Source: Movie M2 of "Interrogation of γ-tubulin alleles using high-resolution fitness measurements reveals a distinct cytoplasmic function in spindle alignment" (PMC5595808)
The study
The authors compare phosphomimetic mutations of γ-tubulin (such as Y362E and Y445D) in Saccharomyces cerevisiae, using genetic interaction screens and live imaging of the mitotic spindle before anaphase.

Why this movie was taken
It is cited among the wild-type examples (M2-M5), used as the reference for mutant cells. Which spindle-length example it is, is not stated. Spindle pole bodies, the two ends of the spindle, carry Spc42-Cerulean (bright spots, shown in grey). Microtubules are not labelled in this experiment. The green and red circles appear to be the tracked poles; which colour is the old or new pole is not stated. The magenta line is probably the hand-drawn bud neck. The grey polygon is probably the cropped cell area. Spinning-disk confocal Z-stacks every 10 s for 10 min, 25 °C; the printed clock runs from 10 to 610 s. There is no scale bar; the spindles analysed start at 0.8-2 µm long.

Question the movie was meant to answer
How do the distance between the two poles, their position and their orientation relative to the bud neck behave over ten minutes?

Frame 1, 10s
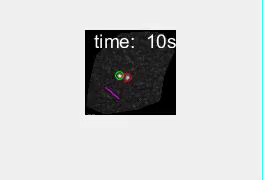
This budding yeast cell holds a short bipolar spindle, probably in metaphase, that has not yet been aligned for division. Yeast divides its nucleus inside an intact envelope, and the spindle is organised by two spindle pole bodies embedded in that envelope, reported here by the core protein Spc42-Cerulean. From other work, γ-tubulin complexes on each pole's nuclear face nucleate the microtubules that attach chromosomes and push the poles apart, while those on the cytoplasmic face nucleate astral microtubules. Through Kar9-myosin transport along actin and dynein pulling at the cortex, the astral microtubules bring the spindle to the neck and point it into the bud. Before anaphase, outward sliding forces are balanced by tension from bi-oriented chromosomes, so length should stay nearly constant while position and angle can change. Wild-type behaviour sets the reference for the γ-tubulin mutants.

Here the poles are separate but close, and both lie on the same side of the presumed neck, probably in the mother. The nearer pole sits roughly two spindle lengths from the neck, and the axis lies closer to parallel to the neck than perpendicular, at least in projection. Microtubules are unlabelled, so forces must be inferred from pole movement.

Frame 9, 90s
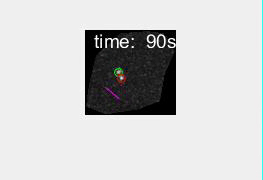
The spindle is turning within the mother-side compartment rather than moving to the neck. It holds its angle until about 40 s, then swings roughly 65-70° by 80 s and falls back about 20° by 90 s. It passes through an orientation parallel to the neck between 40 and 50 s, so the pole that was farther away (red circle) is now the nearer one, while the spindle's midpoint has come barely closer to the neck, after drifting slightly away at 70-80 s.

A swing this fast, with a partial reversal, probably reflects astral microtubules pulling or pushing on one pole and then losing contact, with dynein or Kar9-myosin as candidate motors; none is visible here. The axis is still oblique, so the spindle has changed which pole leads without becoming aligned.

The poles come about a quarter closer together at 50-60 s, just as the axis turns through parallel, regain most of that by 70 s, and are about 15-25% closer than at the start by 90 s. Tilting in depth during the turn could explain this as well as true shortening, and nothing suggests anaphase elongation.

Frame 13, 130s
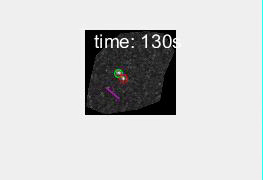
The spindle keeps turning back from its earlier swing and is now nearly parallel to the neck, so it has lost alignment rather than gained it. Its angle to the neck falls from roughly 25-30° at 90 s to about 10° by 120-130 s, in two similar steps at 100 and 120 s. The red-circled pole is still slightly nearer the neck, but neither pole clearly leads.

At 100 s the spindle shifts toward the neck by about a third of its length, mainly through movement of the trailing pole, then drifts back, leaving no net approach. Such a brief excursion suggests weak, short-lived astral pulls or pushes, probably with no sustained capture at the neck or bud cortex.

Apparent pole separation drops by about 15-30% at 100-110 s, to roughly two thirds of its starting value, and recovers by 120 s. A brief tilt in depth is the simplest explanation, although real shortening is possible. The recovery argues against both lasting collapse and anaphase onset, and fits a pre-anaphase force balance.

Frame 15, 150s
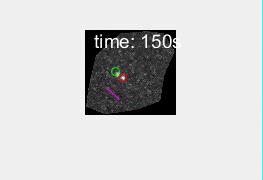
The spindle stays nearly parallel to the neck and deep in the presumed mother, with no sign of capture. By the Spc42-Cerulean spots, the axis passes through parallel between 140 and 150 s and tips about 5° the other way, so the green-circled pole is now marginally nearer the neck. That pole makes most of the small shift, while the red-circled pole stays at about the same distance from the neck. A change this slight fits weak, unsustained astral forces or thermal rocking of the nucleus, and cannot yet be called alignment.

Pole separation probably remains constant. The circles spread apart at 150 s, but the green one no longer centres on its spot; between the spots themselves the distance is about the same as at 130 s, so the circles alone would give a false elongation. The green-circled pole's signal is also fainter relative to its partner, perhaps from noise or focus depth, making its position less certain. The spindle still looks pre-anaphase.

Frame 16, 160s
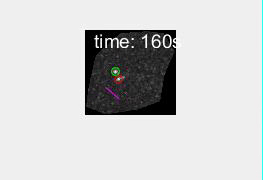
The spindle has swung out of its near-parallel position, and the red-circled pole leads toward the neck again. That pole moved about half a spindle length neckward in 10 s while its partner barely changed its distance from the neck, tilting the axis to roughly 30° from the neck. Motion concentrated at one pole suggests a force on that pole's astral microtubules, such as Kar9-myosin transport or cortical dynein, rather than whole-nucleus drift; microtubule pushing or passive rotation remains possible. The same pole led at 80-90 s, which hints at an asymmetry between the poles, but one return does not establish it. The spindle remains oblique and on the mother side.

The Spc42-Cerulean spots are about 15% farther apart than at 150 s, which restores the starting separation. The spots now lie close to where the circles were already drawn at 150 s, so the overlay appears to have moved one frame ahead of the image and the spots are the safer guide. The poles remain close, without evident anaphase elongation.

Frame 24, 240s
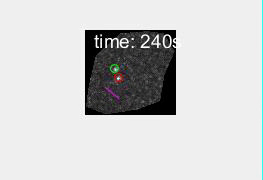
The spindle has stopped swinging and holds an oblique orientation, but it still isn't moving to the neck. The red-circled pole stays nearer the neck for the whole 80 s. By the Spc42-Cerulean spots, the axis tilts to about 35° from the neck at 170-190 s and then stays roughly 25-33° from it. This persistence strengthens the earlier hint of pole asymmetry, perhaps from Kar9-loaded astral microtubules favouring one pole, although a nucleus that is simply not being pulled would also sit still.

Sustained pulling toward the bud looks unlikely: the spindle drifts away by about a quarter of its length by 190 s, then only partly returns, ending slightly farther from the neck than at 160 s.

Pole separation rises by about a quarter by 210 s, then settles at 10-15% above its 160 s value. The spindle may have lengthened slightly or levelled from a tilt; either fits sliding forces balanced by chromosome tension, whereas anaphase would bring continued, much larger elongation.

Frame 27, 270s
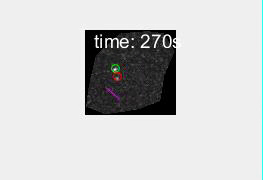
The spindle makes at most a small turn away from parallel to the neck and still isn't drawn toward it. By the tracked circles, its angle to the neck rises from about 27° to nearly 40° by 250 s and then holds; the Spc42 spots suggest a smaller, later turn, so only a shift of about 5-10° is credible. The red-circled pole still leads, and neither pole gets appreciably closer to the neck. This extends the quiet phase and the persistent bias toward one pole, which is compatible with a weak astral tether but does not show active pulling.

The tracked separation falls by almost a fifth by 270 s, yet the spots stay about equally far apart, so shortening is not established. The red-circled pole's Spc42 signal dims at 270 s, probably from defocus or noise rather than protein loss in 10 s, making its position less certain. Without sustained elongation, the spindle still fits a pre-anaphase force balance.

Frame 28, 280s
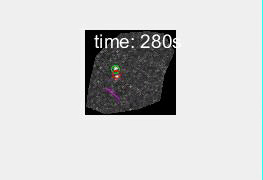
The spindle is still uncaptured on the mother side, but its poles now look somewhat closer together. The Spc42-Cerulean spots show the projected separation falling by roughly 12-15%, matching the decrease the circles already showed at 270 s, as expected if the overlay runs one frame ahead. The circles now shrink by a further third, which the spots do not yet show. A tilt in depth could produce this; real shortening is also possible if inward chromosome tension or minus-end-directed motors briefly outweigh outward sliding. One 10 s step cannot separate these, but the change runs opposite to anaphase elongation.

The axis may turn another 5-10° away from parallel to the neck, too little to count as alignment. The red-circled pole still leads, without a clear approach to the neck, so nothing shows a productive astral pull. Its Spc42 signal is distinct again, which supports the view that the dimming at 270 s was image noise or focus depth rather than protein loss.

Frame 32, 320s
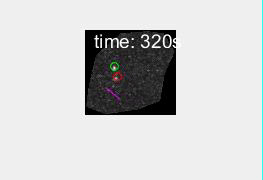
The spindle briefly looks very short and then reopens, which is better explained by tipping in depth than by failing and rebuilding. Between the Spc42-Cerulean spots, pole separation falls about 45% to a minimum at 290 s, where the two spots nearly touch. It recovers only partly at 300-310 s, then widens by about 60% in a single step to reach roughly 1.25 times the 280 s value at 320 s. More than doubling from the minimum within 30 s, with most of it in 10 s, is probably too fast for sliding alone; from other work, pre-anaphase spindles lengthen by only about 0.15 nm per second [PMC7895971]. A nucleus rotating in depth and back would do it, although some real length fluctuation remains possible. The drop at 280 s now looks like the start of this excursion, not lasting shortening.

Both poles take part: they close in on each other at 290 s, then the red-circled pole advances toward the neck by about 0.4 of a starting spindle length by 320 s while its partner stays back. It leads throughout, which would fit a brief astral pull on that pole, but no astral microtubule is visible. With the spots so close, the tracker could also have swapped the poles. The axis ends about 40° from the neck, and the midpoint has come slightly nearer to it, by about a fifth of a spindle length. The final widening alone is not evidence of anaphase.

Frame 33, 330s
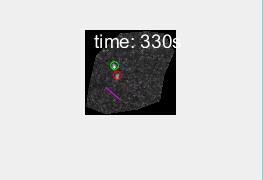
The spindle keeps the pole separation it regained at 320 s without lengthening further, so the rapid widening has stopped rather than become anaphase elongation. The Spc42-Cerulean spots and the tracked circles both give a distance within about 5-10% of the previous frame. A levelling off like this fits a spindle that has tipped back toward the image plane, with outward sliding still balanced by chromosome tension, although one 10 s step is a weak test.

Both poles shift away from the neck, the red-circled one by about a quarter of the spindle length and its partner by about half as much, so the axis eases from roughly 40° to 35° from the neck. The shared direction looks more like drift of the whole nucleus than a pull on one pole, although the larger retreat of the leading pole would also fit loss of a weak astral contact. The red-circled pole still leads and neither pole approaches the neck, so there is still no sign of productive astral capture.

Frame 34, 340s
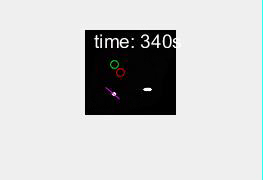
The spindle's state cannot be read directly in this frame, because a sudden, much brighter signal, probably a detector or cosmic-ray artefact, has reset the contrast and hidden both Spc42-Cerulean spots. The bright objects at the neck and elsewhere in the cropped area should not be read as a pole arriving at the neck or as Spc42 dispersing.

If the tracking is right, the poles stay a constant distance apart while the red-circled pole retreats from the neck by about 40% of a spindle length and its partner shifts slightly the same way, so the axis falls from roughly 35° to 15° from the neck. The red-circled pole still leads, but only slightly. Since 150 s the circles have tended to match the spots one frame later, so this pose may belong to the next time point. A mostly one-sided retreat could mean its astral microtubules lost a weak contact or pushed against the cortex, or that the nucleus turned passively. Unchanged separation gives no sign of anaphase, but the turn needs confirmation once the poles are visible again.

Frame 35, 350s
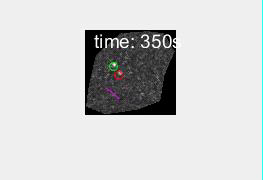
The spindle is intact and still pre-anaphase, and it has backed away from the neck to its most distant position so far while turning toward parallel. Both Spc42-Cerulean spots are visible again, about 15-20° from parallel, so the turn inferred from tracking at 340 s did happen by now. Since the spots were last seen at 330 s, the red-circled pole has retreated by about 0.4 of the spindle's length and its partner by less, which looks like release or pushing at the leading pole, or drift and rotation of the nucleus. The very bright objects vanished within one 10 s step, which supports an artefact rather than Spc42 dispersal or a pole reaching the neck.

The two spots lie almost exactly where the circles were at 340 s, with the same separation, so sliding and chromosome tension still look balanced. The new circles sit about a quarter of a spindle length closer to the neck, but the spots do not, so this is not evidence of astral pulling; the overlay runs about one frame ahead of the image, as it has since 150 s. The red-circled pole leads only slightly, so its bias persists without productive capture. It is also the dimmer spot.

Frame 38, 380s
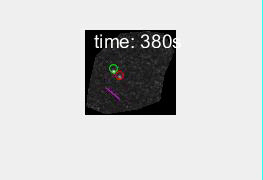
The spindle moves modestly toward the neck but hasn't lined up with it. By the Spc42-Cerulean spots, the red-circled pole advances first, tilting the axis from about 15-20° to 25° from the neck by 370 s. The other pole then catches up in one 10 s step, leaving the axis parallel. The midpoint ends roughly 0.4 of a spindle length closer. A leading pole followed by its partner could reflect a brief astral pull and then the nucleus swinging after it, although drift would also fit, and no microtubule is visible.

Separation rises slightly by 370 s, then falls by about a third, back to roughly its starting value. As at 290 s, tilt in depth is more likely than collapse, and nothing resembles anaphase. The extra bright point near the neck lasts one frame, so it is probably noise, not a pole.

Each set of circles matches the spots one frame later, as it has since 150 s; before then circles and spots agree in the same frame, so only circle-based timings from 150 s on should be shifted by 10 s.

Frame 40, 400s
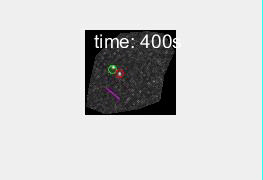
The spindle backs away from the neck, undoing most of its advance at 380 s, so that approach was a brief excursion rather than capture. By the Spc42-Cerulean spots, the green-circled pole retreats first and farther by 390 s. Both poles then move back slightly by 400 s, and the midpoint ends about a quarter of a spindle length farther away. A weak astral contact may have been made and lost, but passive drift of the nucleus would look similar.

The axis tips only about 5-10° from parallel, with the red-circled pole again just leading, as it has for most of the movie.

Pole separation recovers by about 20% at 390 s, then holds. This favours tilt over collapse at 380 s, although a small length fluctuation remains possible, and there is no sign of anaphase elongation. The spots at 390 and 400 s match the circles from one frame earlier, supporting the 10 s overlay lead.

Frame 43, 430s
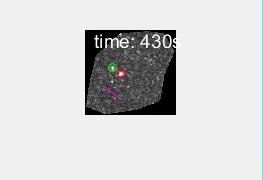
The spindle settles close to parallel with the neck, and the slight lead of the red-circled pole disappears. By the Spc42-Cerulean spots, most of the turn comes by 410 s, when the green-circled pole moves neckward by about a quarter of a spindle length. The axis passes through parallel to about 10° the other way, then eases to about 5° by 430 s, leaving the green-circled pole marginally nearer. The midpoint gets no closer over the interval, so the turn is essentially a rotation in place, as weak unbalanced astral forces or passive rocking of the nucleus would produce. The red-circled pole's bias is therefore not fixed, which weakens the earlier suggestion of a persistent tether.

Separation rises gradually by about 10-15% by 430 s, within earlier fluctuations and without anaphase-like growth.

Spc42 signal fades at the green-circled pole at 410 s and at its partner at 420 s, and the partner recovers within 10 s, probably through noise or focus depth rather than protein exchange. The bright point between spindle and neck at 430 s is probably noise in a rescaled image.

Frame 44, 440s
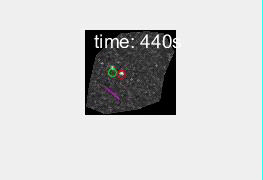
The spindle itself is essentially unchanged: it stays short, nearly parallel to the neck and uncaptured on the presumed mother side. Both Spc42-Cerulean spots remain within tracking error of their 430 s positions, so the axis is still within about 5° of parallel, neither pole clearly leads, and the midpoint gets no closer to the neck. The spots may be about 10% farther apart, no more than earlier fluctuations, so outward sliding still appears balanced by chromosome tension, with no sign of anaphase.

The green circle has jumped about 0.4 of a spindle length toward the neck, but there is no Spc42 signal at its centre; that pole's spot, now fainter, remains at its far edge. With the overlay probably running 10 s ahead, this may anticipate a neckward swing by that pole, perhaps through an astral pull or passive rotation. It could also be a tracking error on a dim spot, so the next frame should test it.

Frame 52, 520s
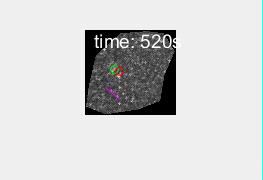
The spindle leaves its near-parallel position and settles obliquely, this time with the green-circled pole leading. By 450 s that pole's Spc42-Cerulean spot has moved to where its circle sat at 440 s, confirming the suspected swing and the overlay's lead. Its partner moves little, so the axis opens to about 25° from the neck. It then rocks, mostly between 15 and 30° with one brief tilt to about 35° at 470 s. The earlier bias toward the red-circled pole was therefore not a lasting pole identity. A brief astral pull on the newly leading pole could have turned the spindle, as could passive nuclear rotation. The midpoint's small initial advance is lost by 480 s, so there is no productive capture.

Pole separation falls by about a fifth at 450 s and, from 470 s, stays about 30% below its 440 s value, close to where it began at 10 s. Modest shortening or sustained tilt could explain it; anaphase could not.

At 520 s the spots are nearly lost in noise. A bright point lies outside the red circle, but equally bright points are scattered across the cell, so neither length nor angle is reliable. By now the overlay seems to run about two frames ahead of the image, so these circles do not describe this moment either.

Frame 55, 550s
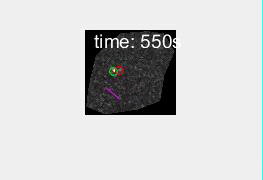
The spindle keeps its oblique pose with the green-circled pole leading, and it is still not drawn to the neck. Both Spc42-Cerulean spots return at 530 and 540 s near where the tracker had placed the poles at 510 and 520 s, so the fading at 520 s was probably noise rather than loss of a pole. The bright point outside the red circle is gone, so it was probably noise too. The axis lies roughly 20-30° from the neck at 530-540 s, perhaps steeper by 550 s, with only small rocking between frames. Neither pole advances appreciably, which fits weak or balanced astral forces, or a nucleus at rest.

The poles look about a quarter closer at 540 s, but the red-circled pole's spot is faint throughout, so this brief closing is uncertain; the spindle still looks pre-anaphase. At 550 s the green-circled pole's signal dominates and its partner is almost lost. Spc42 signal has faded steadily against the background since the start, probably by photobleaching, so a weak pole is now easily hidden by noise and that frame cannot establish a length change.

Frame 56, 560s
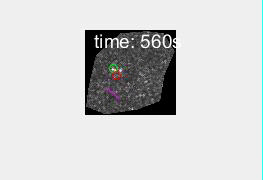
The spindle itself has changed little: it remains short, oblique and uncaptured in the presumed mother. Both Spc42-Cerulean spots are distinct again, about one starting spindle length apart, with the axis still roughly 30-35° from the neck and the green-circled pole leading. The partner's return supports reading its faintness at 550 s as weak signal in noise, not loss of Spc42. Both spots lie close to the circles drawn at 540 s, as expected if the overlay now runs about 20 s ahead, so sliding and chromosome tension still appear balanced.

The red circle, however, has jumped about two thirds of a spindle length toward the neck, while its pole's spot stays outside it and no clear Spc42 signal fills its centre. If this anticipates a coming position, that pole is about to swing past its partner and take the lead, perhaps through a brief astral pull or passive nuclear rotation. A tracking error in this noisy image is equally possible. With the overlay this far ahead, the swing would be expected about two frames later, so it still needs confirmation from the spots.

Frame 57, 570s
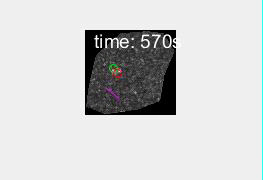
The spindle probably keeps its short, oblique pose, with no sign yet of the swing suggested at 560 s. The two faint Spc42-Cerulean signals that can be followed stay near their previous positions, one at the green circle and the other at the far edge of the red circle. No distinct Spc42 spot appears where the red circle sat at 560 s. Because the overlay runs about two frames ahead, that absence does not rule the swing out; a rapid astral pull, a passive rotation and a tracking error all remain possible. On this reading, the axis is still roughly 30-35° from the neck, with the green-circled pole leading.

The poles look perhaps 15-20% closer, but both signals are barely above noise, so the spindle still fits a pre-anaphase force balance. The red circle has moved about a third of a spindle length back from the neck but still lies nearer it than its partner's circle, so the tracker continues to place that pole in the lead. Neither pole shows capture at the neck.

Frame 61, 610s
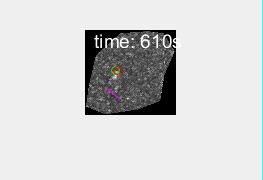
The spindle remains pre-anaphase and mobile to the end, making a late turn and perhaps an approach to the neck without docking. By 580 s the green-circled pole's Spc42-Cerulean spot has moved back from the neck and a faint partner has swung past it, so the red-circled pole now leads by roughly 20-25°: the swing the tracker drew at 560 s, confirmed two frames later. At 590 s both spots are clearer, and the axis eases to about 15° from the neck.

From 600 s a bright spot lies nearly a spindle length closer to the neck than the previous midpoint. It persists at 610 s, making a pole more likely than noise, although its identity is uncertain: the red-circled pole may have moved on neckward with its partner following, or the green-circled pole may have swung past it, as the circles drawn at 580 and 590 s imply. With a fainter partner near the overlapping circles, the axis would be steep, about 65-70° from the neck at 610 s, perhaps after a brief astral pull or passive rotation.

Because the overlay runs about two frames ahead, the overlapping circles at 600-610 s cannot be checked against any image and should not be read as spindle collapse. Across ten minutes, this wild-type cell shows fluctuating projected length and repeated turning, but neither sustained elongation nor established capture at the neck.

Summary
Budding yeast must point its short spindle through a preset bud neck. From other work, sliding forces push the spindle poles apart while bi-oriented chromosomes pull them together, and astral microtubules, moved by Kar9-myosin and dynein, position the spindle. Here, only the poles are seen, through Spc42-Cerulean, so forces are inferred.

This wild-type cell begins at 10 s with a short spindle, roughly two spindle lengths from the neck, probably in the mother. A swing of about 65-70° by 80 s changes which pole leads. The spindle then rocks near parallel to the neck, holds obliquely from about 160 to 330 s, and by 350 s has backed off to its most distant position and turned toward parallel. An approach by 380 s is more than half undone by 400 s. The green-circled pole leads clearly from 450 s, and its partner again by 580 s. Late spots suggest a steeper axis and an approach, but signal is poor. Pole separation fluctuates without anaphase-like growth, so the spindle remains pre-anaphase.

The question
The movie answers partly. Projected pole distance dips by about a quarter to a third at 50-60 and 100-110 s, runs mostly 10-40% above its starting value from 190 to 460 s apart from dips at 290-310 and 380 s, and is back at or below the start from 470 s. Without a scale bar or depth information, levelling of a tilted spindle cannot be separated from real change in length.

Position wanders without lasting capture: the spindle's midpoint stays about 2 to 2.7 starting lengths from the neck, closest near 100 s and probably at 600-610 s, farthest at 350 s. Orientation varies most, from parallel (140-150, 380, 430 s) to oblique (160-330, 450-570 s). At 610 s the axis may be about 65° from the neck, but pole identity is uncertain.

Two things limit precision. Spc42 signal falls about fourfold against background, probably by photobleaching, so late poles are often near noise. The overlay matches the image until 140 s, then runs 10 s ahead from 150 s and about 20 s ahead from roughly 470 s, so the spots, not the circles, should set the timing.

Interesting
1. The leading pole changes repeatedly (by 80-90, 410-450 and 580 s), so bias toward the bud may not yet be fixed. In other work, short wild-type spindles often still carry Kar9 symmetrically, and even with Kar9 on one pole fewer than half were well aligned; alignment followed Kar9's time in the bud instead [PMC7895971]. Confidence is moderate, because close spots at 290 s could let the tracker swap poles. An old-pole marker with Kar9-GFP and labelled microtubules would test whether Kar9 relocates or contacts simply fail.

2. Turns often come from one pole moving while its partner stays nearly still (160, 450 s). This suggests brief astral forces on one pole, but passive nuclear rotation remains possible; confidence is low to moderate. Compare *kar9Δ* and *dyn1Δ* cells, or nuclear-pore motion after microtubule depolymerisation, with simultaneous astral microtubule imaging.

3. Separation can dip and recover within tens of seconds (280-320 s), and the reopening from 310 to 320 s spans about half a starting spindle length. For a spindle of 0.8-2 µm that would be 40-100 nm per second, against mean pre-anaphase growth of about 0.15 nm per second [PMC7895971]. Tilt in depth is likelier than spindle "breathing", with moderate confidence. Three-dimensional distances from the existing Z-stacks would separate them; if real shortening remains, kinetochore markers and mutants of Cin8 or Kar3 could test force balance.

